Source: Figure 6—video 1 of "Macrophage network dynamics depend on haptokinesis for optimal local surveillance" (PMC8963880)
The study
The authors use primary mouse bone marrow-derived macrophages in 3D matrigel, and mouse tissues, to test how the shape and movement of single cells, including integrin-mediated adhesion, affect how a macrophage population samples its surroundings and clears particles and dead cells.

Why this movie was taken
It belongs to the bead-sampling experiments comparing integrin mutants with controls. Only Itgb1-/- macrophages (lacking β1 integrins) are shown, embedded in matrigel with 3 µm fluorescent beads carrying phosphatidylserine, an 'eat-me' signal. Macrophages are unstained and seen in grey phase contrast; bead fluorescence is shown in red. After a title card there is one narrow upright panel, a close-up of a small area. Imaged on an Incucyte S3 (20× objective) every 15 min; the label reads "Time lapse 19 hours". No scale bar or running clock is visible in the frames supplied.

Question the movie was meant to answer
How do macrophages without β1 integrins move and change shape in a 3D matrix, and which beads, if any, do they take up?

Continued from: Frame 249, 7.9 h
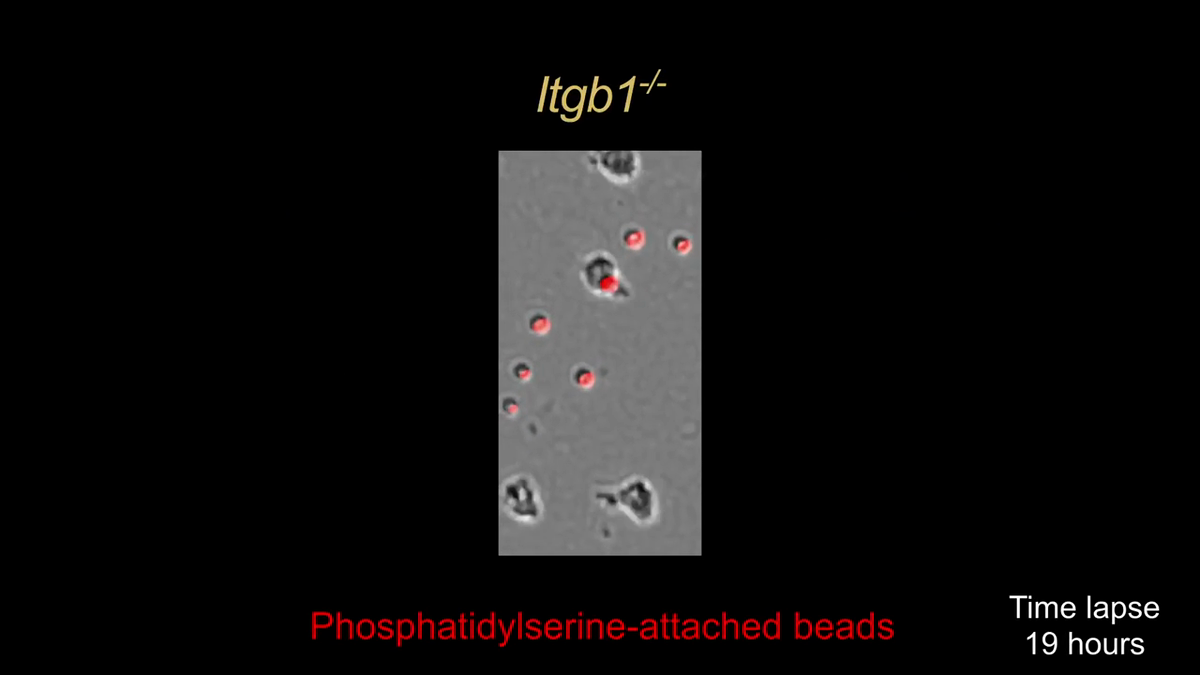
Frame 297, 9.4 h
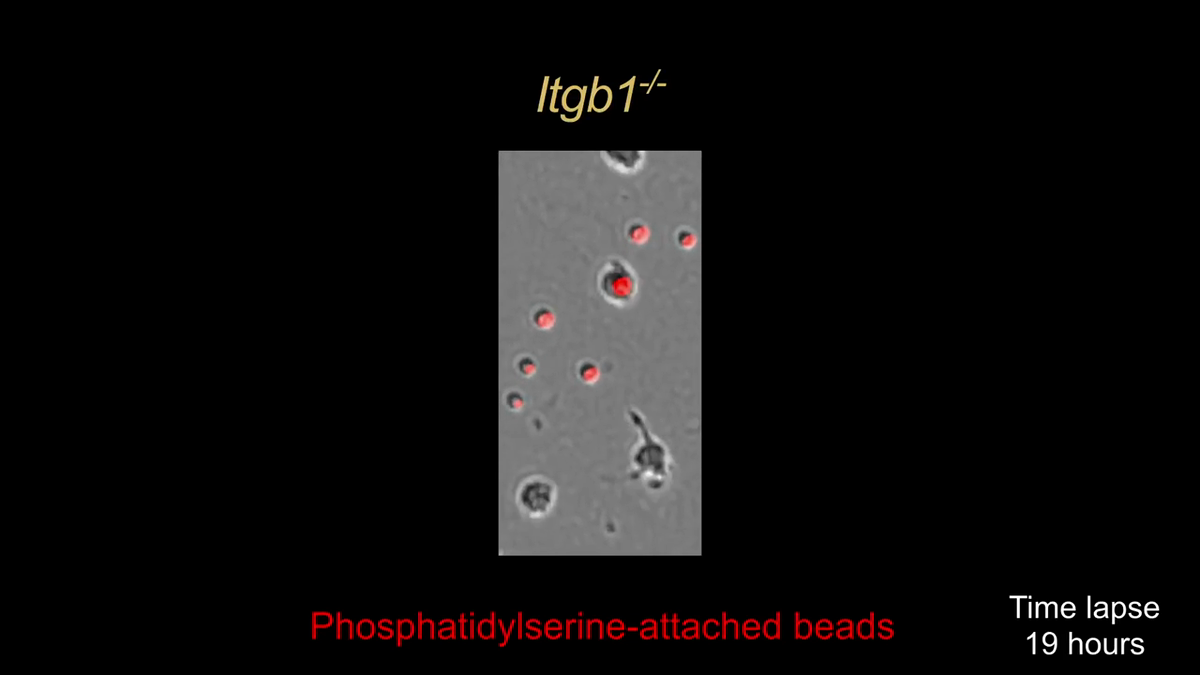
The upper Itgb1-/- macrophage now holds its captured bead as cargo. After sitting near the cell edge until about 8.9 h, the bead shifts to the middle of the rounded cell by 9.4 h, and cell and bead together end up displaced relative to the six free beads. This strengthens the case for engulfment. Reshaping or turning of the cell could centre the bead, and so could transport of a phagosome by dynein, but nothing here reports motors. In J774 macrophages, 3 µm phagosomes travel steadily to the nucleus at about 2 µm per minute (PMC5719076), so a bead lingering near the edge for over two hours is a poor match to prompt transport. A bead attached to the surface also remains possible.

The lower right macrophage shows that losing β1 does not abolish movement. It stretches sideways with a long thin process, loses that and rounds by 8.4 h, then relocates most of a cell diameter toward the free beads while putting out short-lived protrusions. By 9.4 h one has become a slender process longer than the cell body, still short of any bead. Its rapid changes of axis suggest weakly anchored searching, perhaps using other integrins or contractility; chemotaxis cannot be inferred. The lower left macrophage mostly rounds up nearby.

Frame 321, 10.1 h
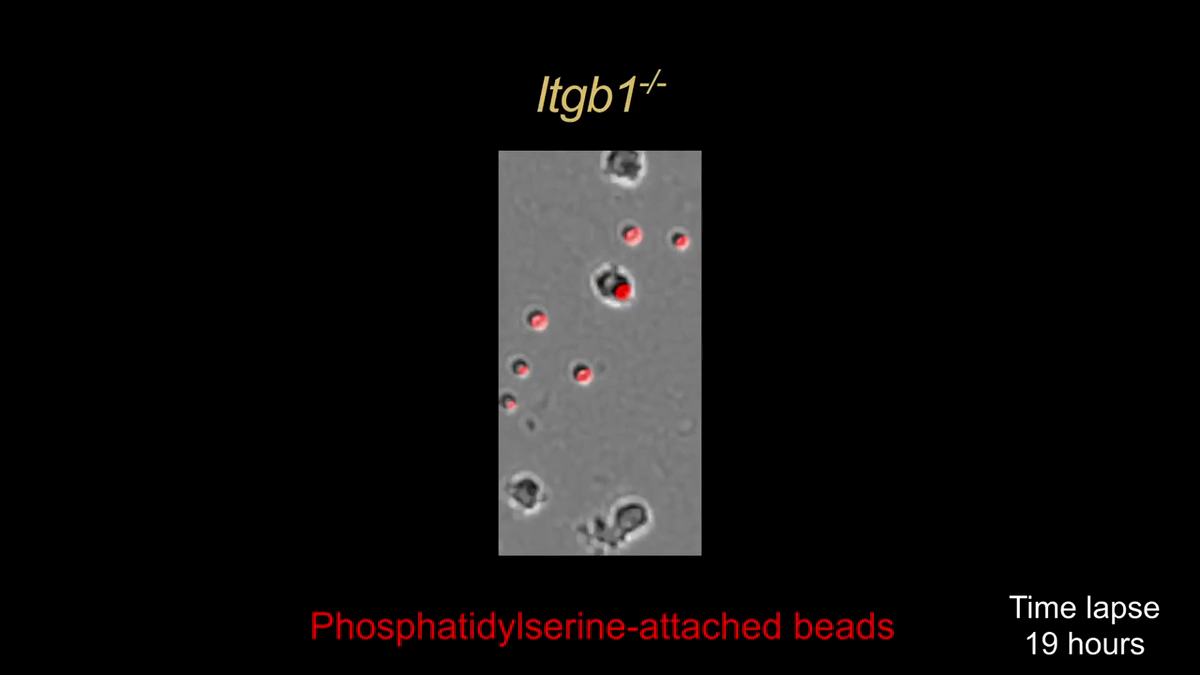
The lower right Itgb1-/- macrophage abandons its reach toward the beads and backtracks. Its long slender process is gone by 9.6 h, leaving a compact cell with a ruffled edge. It then moves more than one cell diameter away from the beads in about 45 min (three images), and by 10.1 h has a broad, branched protrusion on the far side. Protrusion and movement therefore remain vigorous without β1, but the direction keeps reversing, so search probably covers old ground. The new protrusion overlaps a small non-fluorescent speck that is no longer separately visible; the cell may be sampling debris, but uptake is not shown.

The upper macrophage keeps its bead with almost no net movement, yet the bead shifts from the centre back to the cell edge. Steady inward phagosome transport would not do this; cell reshaping or rotation, or a surface-bound bead, fits better. The lower left cell extends and retracts protrusions largely in place. Six beads remain free.

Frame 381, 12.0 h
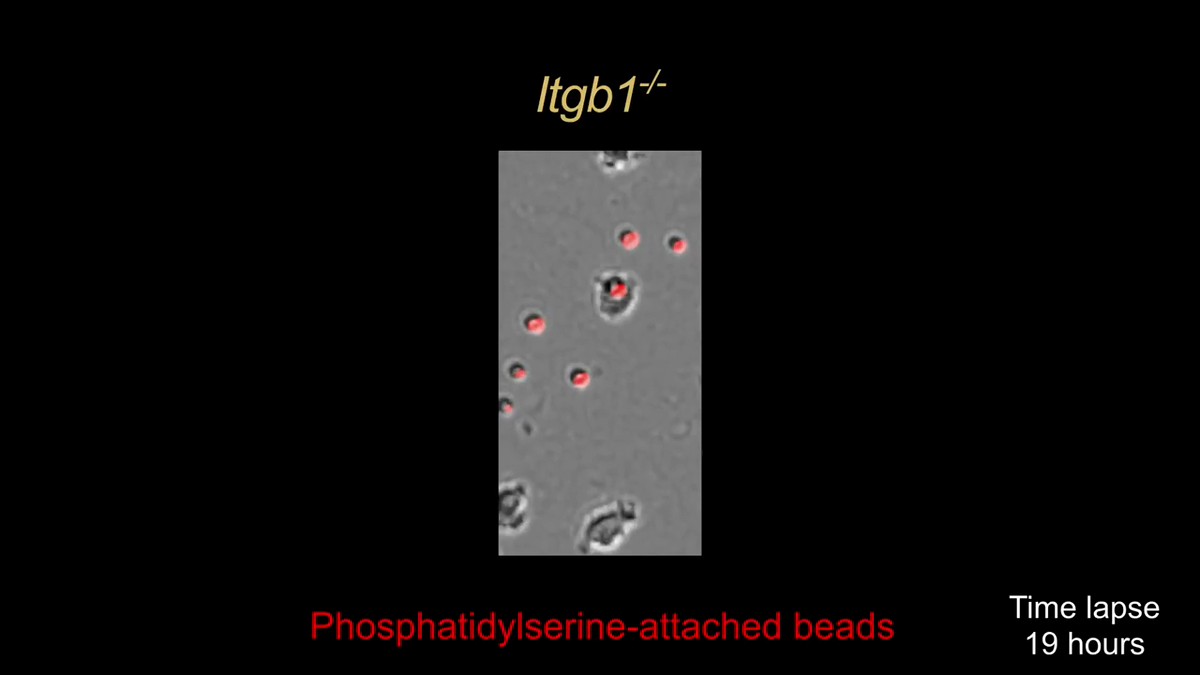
All three Itgb1-/- macrophages in full view keep remodelling, but little of that activity becomes travel. The lower right cell shows this best: it withdraws its broad protrusion by 10.5 h, throws out new ones on opposite sides, then a thin lateral process at 11.1 h that is gone by 11.4 h and a long pointed one at 11.7 h. Its body ends only about half a cell diameter from where it began, and the lower left cell shifts a similar distance away from the beads. Actin assembly is thus plentiful; probably what fails is lasting anchorage that would let one protrusion win.

The upper macrophage retains its bead through a ragged extension and retraction around 10.8 h. The bead wanders between centre and opposite edges while the cell stays put, which fits passive displacement as the cell reshapes or turns better than directed inward transport. It is firmly held, though internalisation remains unproven. No second bead is taken; the six free beads stay out of reach, and the uppermost cell leaves view and partly returns.

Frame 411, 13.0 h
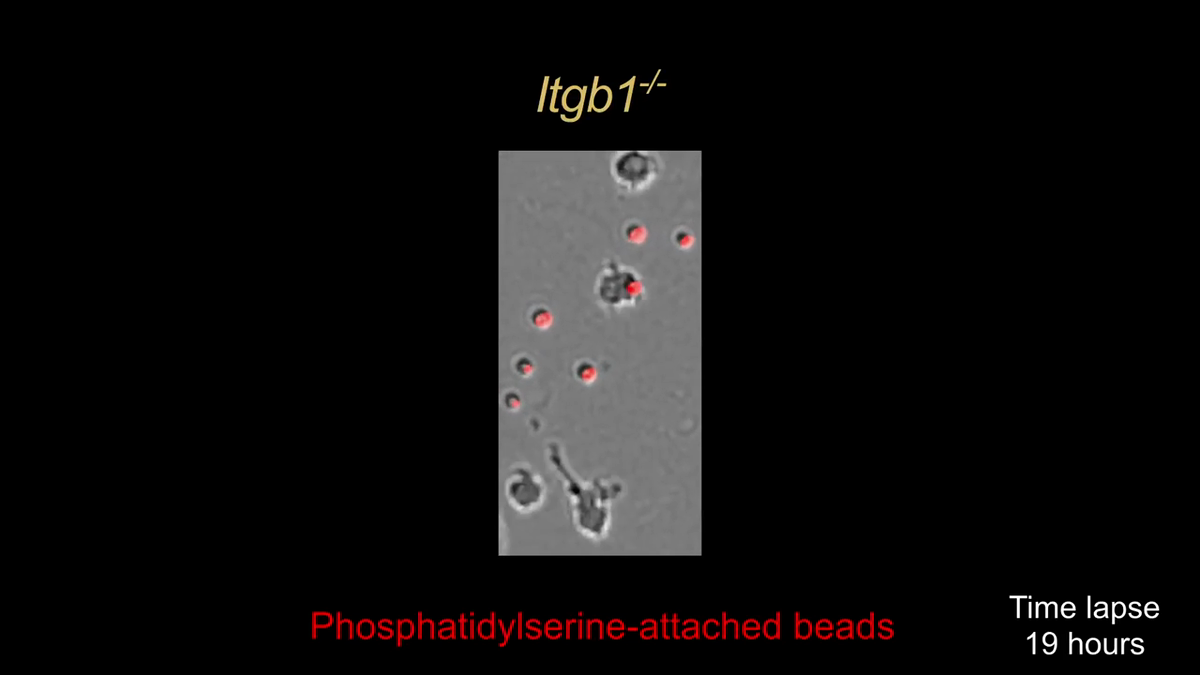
The lower right Itgb1-/- macrophage switches from competing protrusions to one dominant process. It is compact and ruffled at 12.3 to 12.5 h and puts out two opposed horns at 12.7 h. By 12.8 h one horn is gone and the other is a stalk longer than the cell body, with a fan-like tip. The stalk passes beside the lower left macrophage, whose edge turns ragged on the facing side; their outlines nearly meet, but contact cannot be resolved, and by 13.0 h the neighbour is round again. The stalk then remains, its tip near the same place relative to the free beads, while the body has shifted only slightly toward it. A new branched protrusion is already growing on another side.

This process outlasts the earlier ones and may have brief grip, perhaps through other integrins or by wedging in gel pores, but the movement it brings is small and the tip is still short of any bead.

The upper macrophage stays put while its bead moves from the interior to one edge and then another, again favouring reshaping or rotation. The uppermost cell moves back into view, toward the beads. Six beads remain free.

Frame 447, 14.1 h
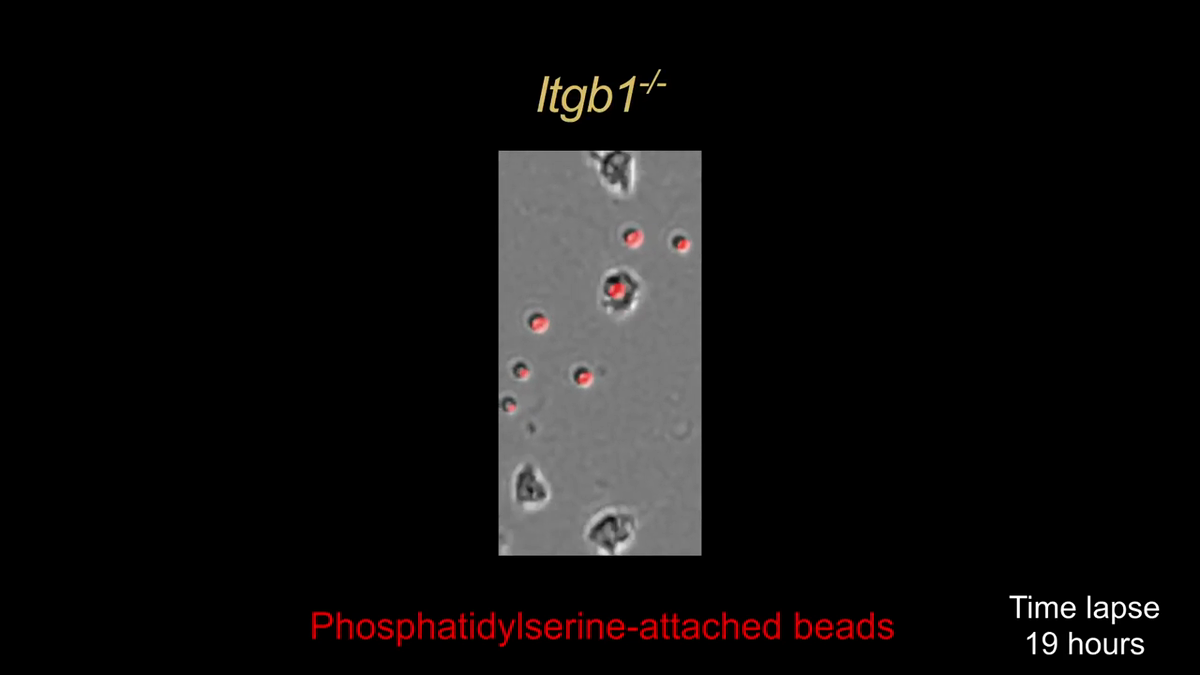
The lower right Itgb1-/- macrophage fails to turn its long process into forward movement. At 13.2 h the process is slightly longer, with a forked tip, and a short protrusion appears at the opposite end of the cell. By 13.4 h both are gone and the cell is compact. By 14.1 h its body lies about a quarter of a cell diameter farther from the beads and about half a diameter to one side, so the tip came back to the body instead of hauling it forward. Without β1, the tip probably detached and cortical contraction reeled it in, although the release itself is too fast to see at one image per 15 min.

The uppermost macrophage repeats this on the other side: at 13.4 h it sends ragged protrusions to the vicinity of the nearest bead, then withdraws, leaving the bead unmoved. Contact cannot be resolved, so this could be either failed reach or failed capture.

The upper macrophage keeps its bead, mostly near one edge until it overlies the centre of the rounder cell at 14.1 h. A fifth macrophage shows a ragged margin at the edge of the field beyond the lower left cell from 13.2 h, and withdraws by 14.1 h. Six beads remain free.

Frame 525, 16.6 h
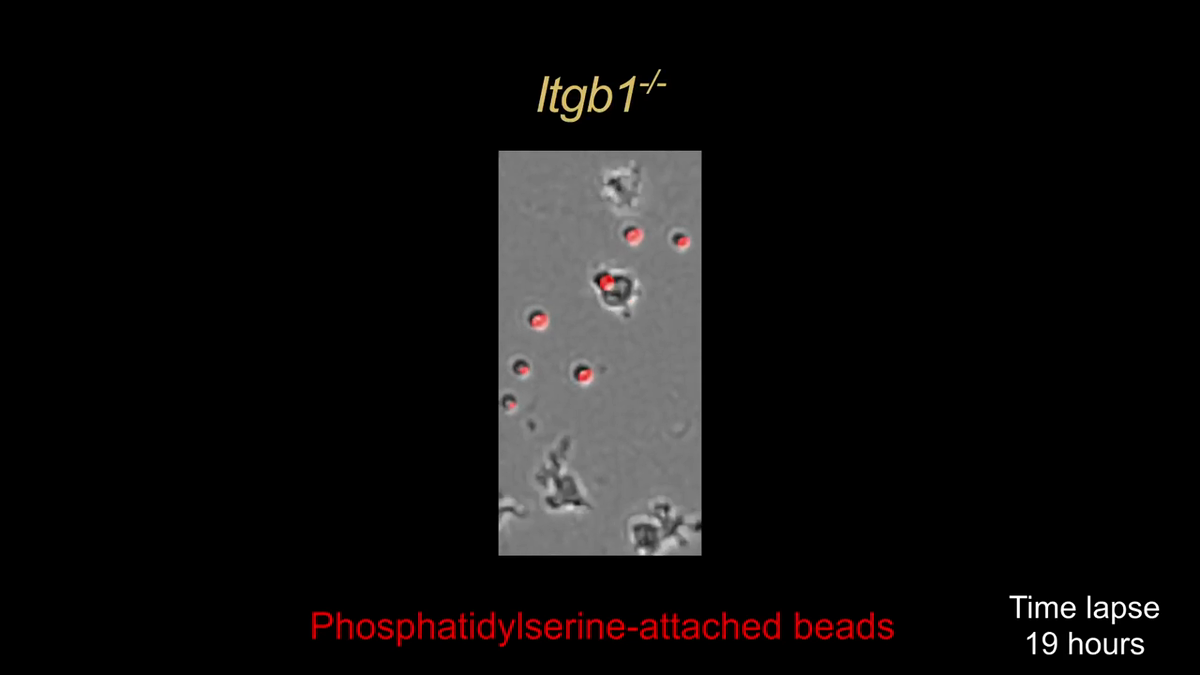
The lower left Itgb1-/- macrophage breaks symmetry repeatedly. It sends a branched protrusion toward the free beads at 14.7 h and withdraws it, is smooth and round at 15.6 h, and has thin processes at opposite ends by 16.2 h. By 16.6 h it again favours a branched protrusion toward the beads, its body displaced sideways by most of a cell diameter. Rapid polarisation therefore does not require β1, but the tip is still short of any bead and lasting traction remains unproven.

The lower right cell protrudes on its bead-facing side, yet slips away until mostly out of view at 15.8 h. The small non-fluorescent speck it covered at 10.1 h is gone from the bared gel, while a similar speck elsewhere is unchanged, so this cell probably took up or dragged off debris. It then apparently returns, displaced sideways with a branched protrusion, uncoupling protrusion direction from travel. The uppermost cell sends a long process sideways at 15.6 to 15.8 h, then reaches the margin of the nearest bead at 16.0 h and ends ragged beside it, without moving it.

The upper macrophage's bead crosses from one edge to the opposite between 16.2 and 16.6 h, with the cell nearly stationary. It now bulges at the outline, so surface attachment remains plausible. Six beads stay free. At 16.6 h a fifth macrophage again extends a thin process into view at the field edge.

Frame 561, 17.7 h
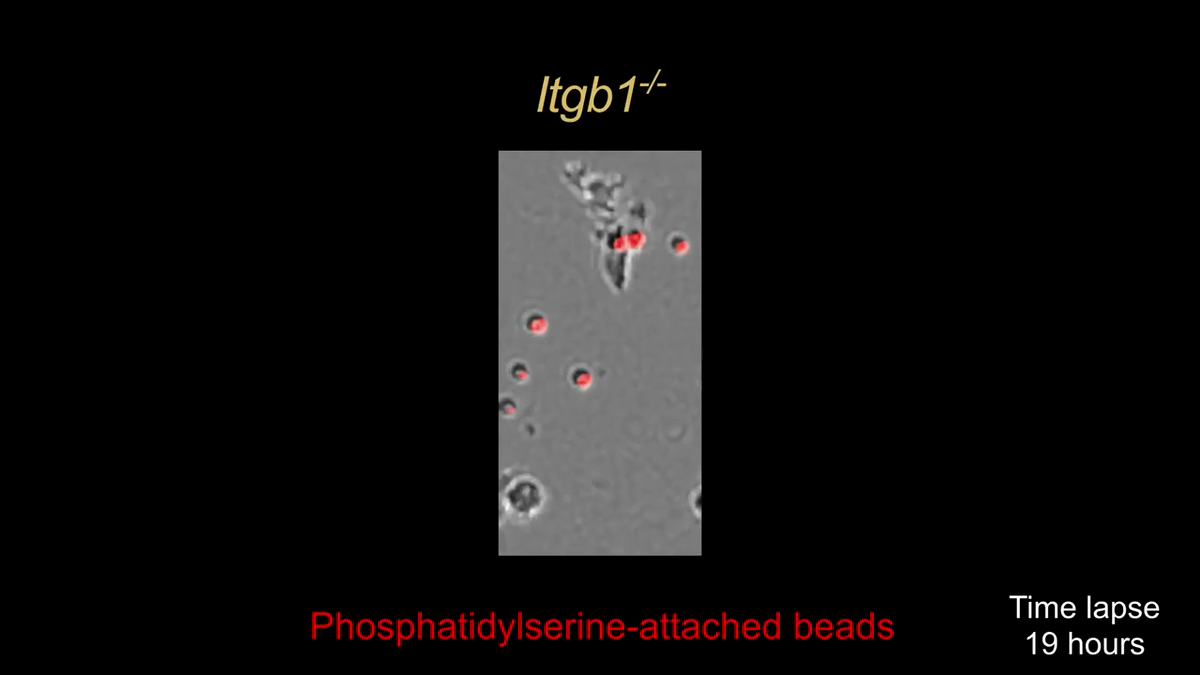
The bead-carrying Itgb1-/- macrophage now travels, giving the best evidence yet that the bead is firmly held. It stays rounded until 17.4 h, elongates at 17.5 h, and by 17.7 h lies about one cell diameter closer to the uppermost macrophage, with a tapered rear. The bead travels with it and ends beside a free bead, which has not visibly been pulled. Internalisation remains unproven. The uppermost cell had pushed a ragged protrusion to the margin of that free bead at 17.5 h, so the two cell outlines now meet or overlap, and neither second capture nor cell-cell contact can be resolved.

The lower left cell shows a protrusion leading travel: by 16.8 h its body occupies roughly where its bead-facing protrusion had been, more than a cell diameter gained in 15 min. By 17.0 h, one image later, it has gone back just as far, and it ends rounded and farther away. The lower right cell becomes spindle-shaped and leaves the field almost completely, its process leading. Movement can thus follow protrusion without β1, probably through other integrins or contractile squeezing, but bead-directed gains are not held.

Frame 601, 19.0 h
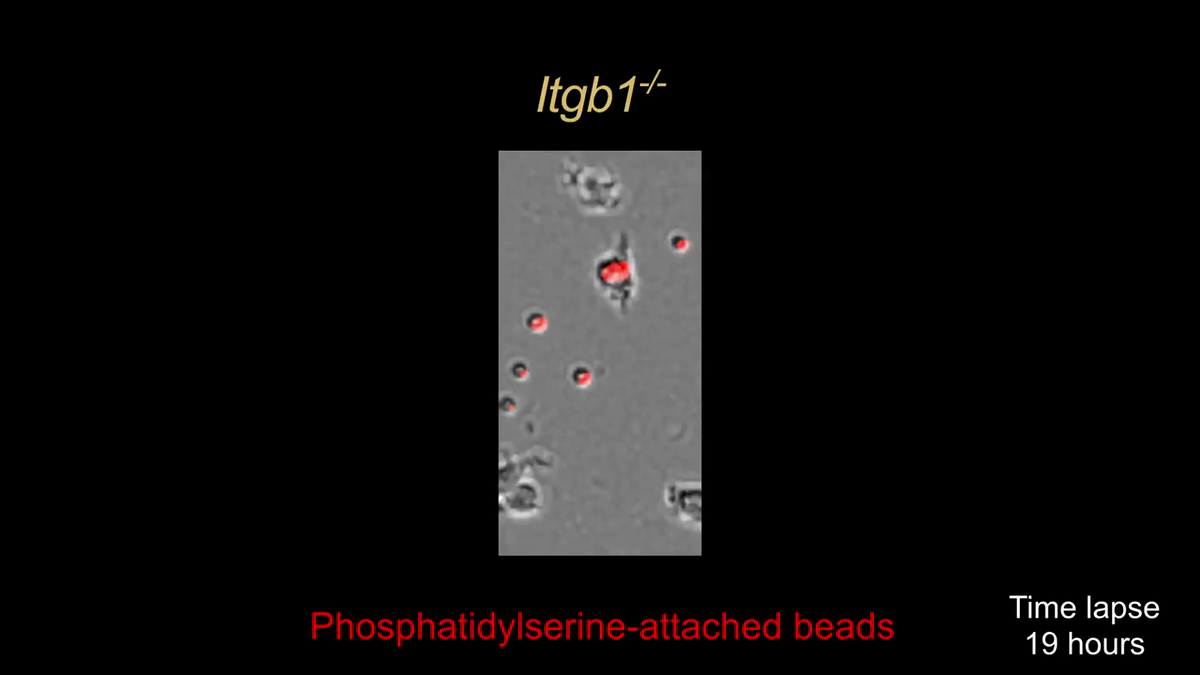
The bead-carrying Itgb1-/- macrophage captures a second phosphatidylserine bead, the free one it met at 17.7 h. By 18.0 h that bead has left its long-held position and moves with the first as the cell backs away from the uppermost macrophage. By 18.1 h both beads lie over the compact body, which bears tapered processes at opposite ends. Joint displacement by about two bead diameters shows firm binding and probably engulfment, though internalisation remains unproven. Carrying one bead has not exhausted capture, which fits receptors other than β1 driving recognition and actin wrapping. Search and sustained contact are therefore likelier limits than uptake, but this needs a control.

The uppermost cell withdraws empty, separating the outlines. The lower left cell stays round; the branched process beside it, pointing toward the beads, more probably belongs to a fifth macrophage entering at the field edge, because a bright halo separates it from the round body. The lower right cell partly re-enters with short protrusions. None reaches a bead, and five of seven beads remain free. Identical fine outlines from 18.1 to 19.0 h suggest a held final frame, not cells coming to rest.

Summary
Macrophages in a gel clear near-stationary particles in two steps: they reach them, then bind and engulf them. In other work, β1 integrins grip matrix ligands during movement, while other receptors recognise phosphatidylserine.

At first view (2.7 h) four Itgb1-/- macrophages are compact and seven beads are free. The cells then repeatedly extend, retract and reverse. The upper macrophage draws in one bead by 7.3 h, carries it, and takes a second by 18.0 h, about 4.5 h and 18.5 h after the first image. A lower cell grows a process longer than its body at 12.8 h, but by 13.4 h it has withdrawn it and gained nothing toward the beads. Some movements do follow protrusions, as at 16.8 h, when a cell advances more than its own diameter in 15 min, but it goes straight back. The lower left cell ends where it began, the upper and uppermost about one cell diameter away; the lower right is partly out of view, so its displacement is a minimum. Five beads remain free. Shape remodelling and capture therefore persist without β1; stable anchorage is probably what is lost. Labelled times include title frames and a held ending: the cells' record is 76 images at 15 min, nearly 19 h, shown between 2.7 and 18.1 h, so true intervals while the cells move are about a third longer than labelled.

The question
The movie answers the descriptive question clearly for these four cells, but only partly for the role of β1. Macrophages lacking β1 change shape vigorously and can move about a cell diameter or more, but they reverse often and gain little net distance (compare 2.7, 7.9, 13.0 and 18.1 h). One macrophage takes two nearby beads (6.9–7.3 h and 17.7–18.1 h), shown by the beads travelling with it; full internalisation is not proven. The other three carry no bead away. Limited search is a better fit than failed uptake. The study's companion movies point the same way: with the same kind of beads, untreated wild-type macrophages are long and branched, cross the field and carry off at least three beads, and in matrigel without beads wild-type cells elongate while Itgb1-/- cells stay mostly compact. Those are separate fields with different bead layouts, so they do not measure the deficit or, alone, show that haptokinesis is required.

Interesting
1. The first captured bead wanders between the cell's centre and edges (9.4–16.6 h). It may be tethered to the surface, or inside a phagosome that is moved as the cell reshapes or turns. In J774 macrophages, 3 µm phagosomes go steadily to the nucleus (PMC5719076), so the wandering is unlike simple motor transport. Confidence is high for the wandering, low for the cause. Confocal imaging with a membrane label and a pH-sensitive bead would separate these.

2. Long processes can form without holding ground (12.8–13.4 h). Weak adhesion through other integrins, or wedging in gel pores, could support them briefly. Confidence is moderate. Traction microscopy, faster imaging, and blocking β2 or αv integrins or myosin II would test this.

3. Approaching a bead does not always lead to capture. The uppermost cell nears one bead repeatedly from 13.4 h, reaches its margin at 16.0 and 17.5 h, and leaves empty, yet its neighbour takes that bead by 18.0 h. Cells may differ in receptors or contact time, or the first may simply have missed in depth. Confidence is low. Three-dimensional contact tracking with MerTK and Axl labelling, in mutant and control cells, would test it.

4. The lower right cell takes no bead, but a dark speck it covered at 10.1 h is gone when it moves off at 15.6 h, so it may have cleared debris. Confidence is high for the loss, low for uptake over displacement. Labelled debris would decide.

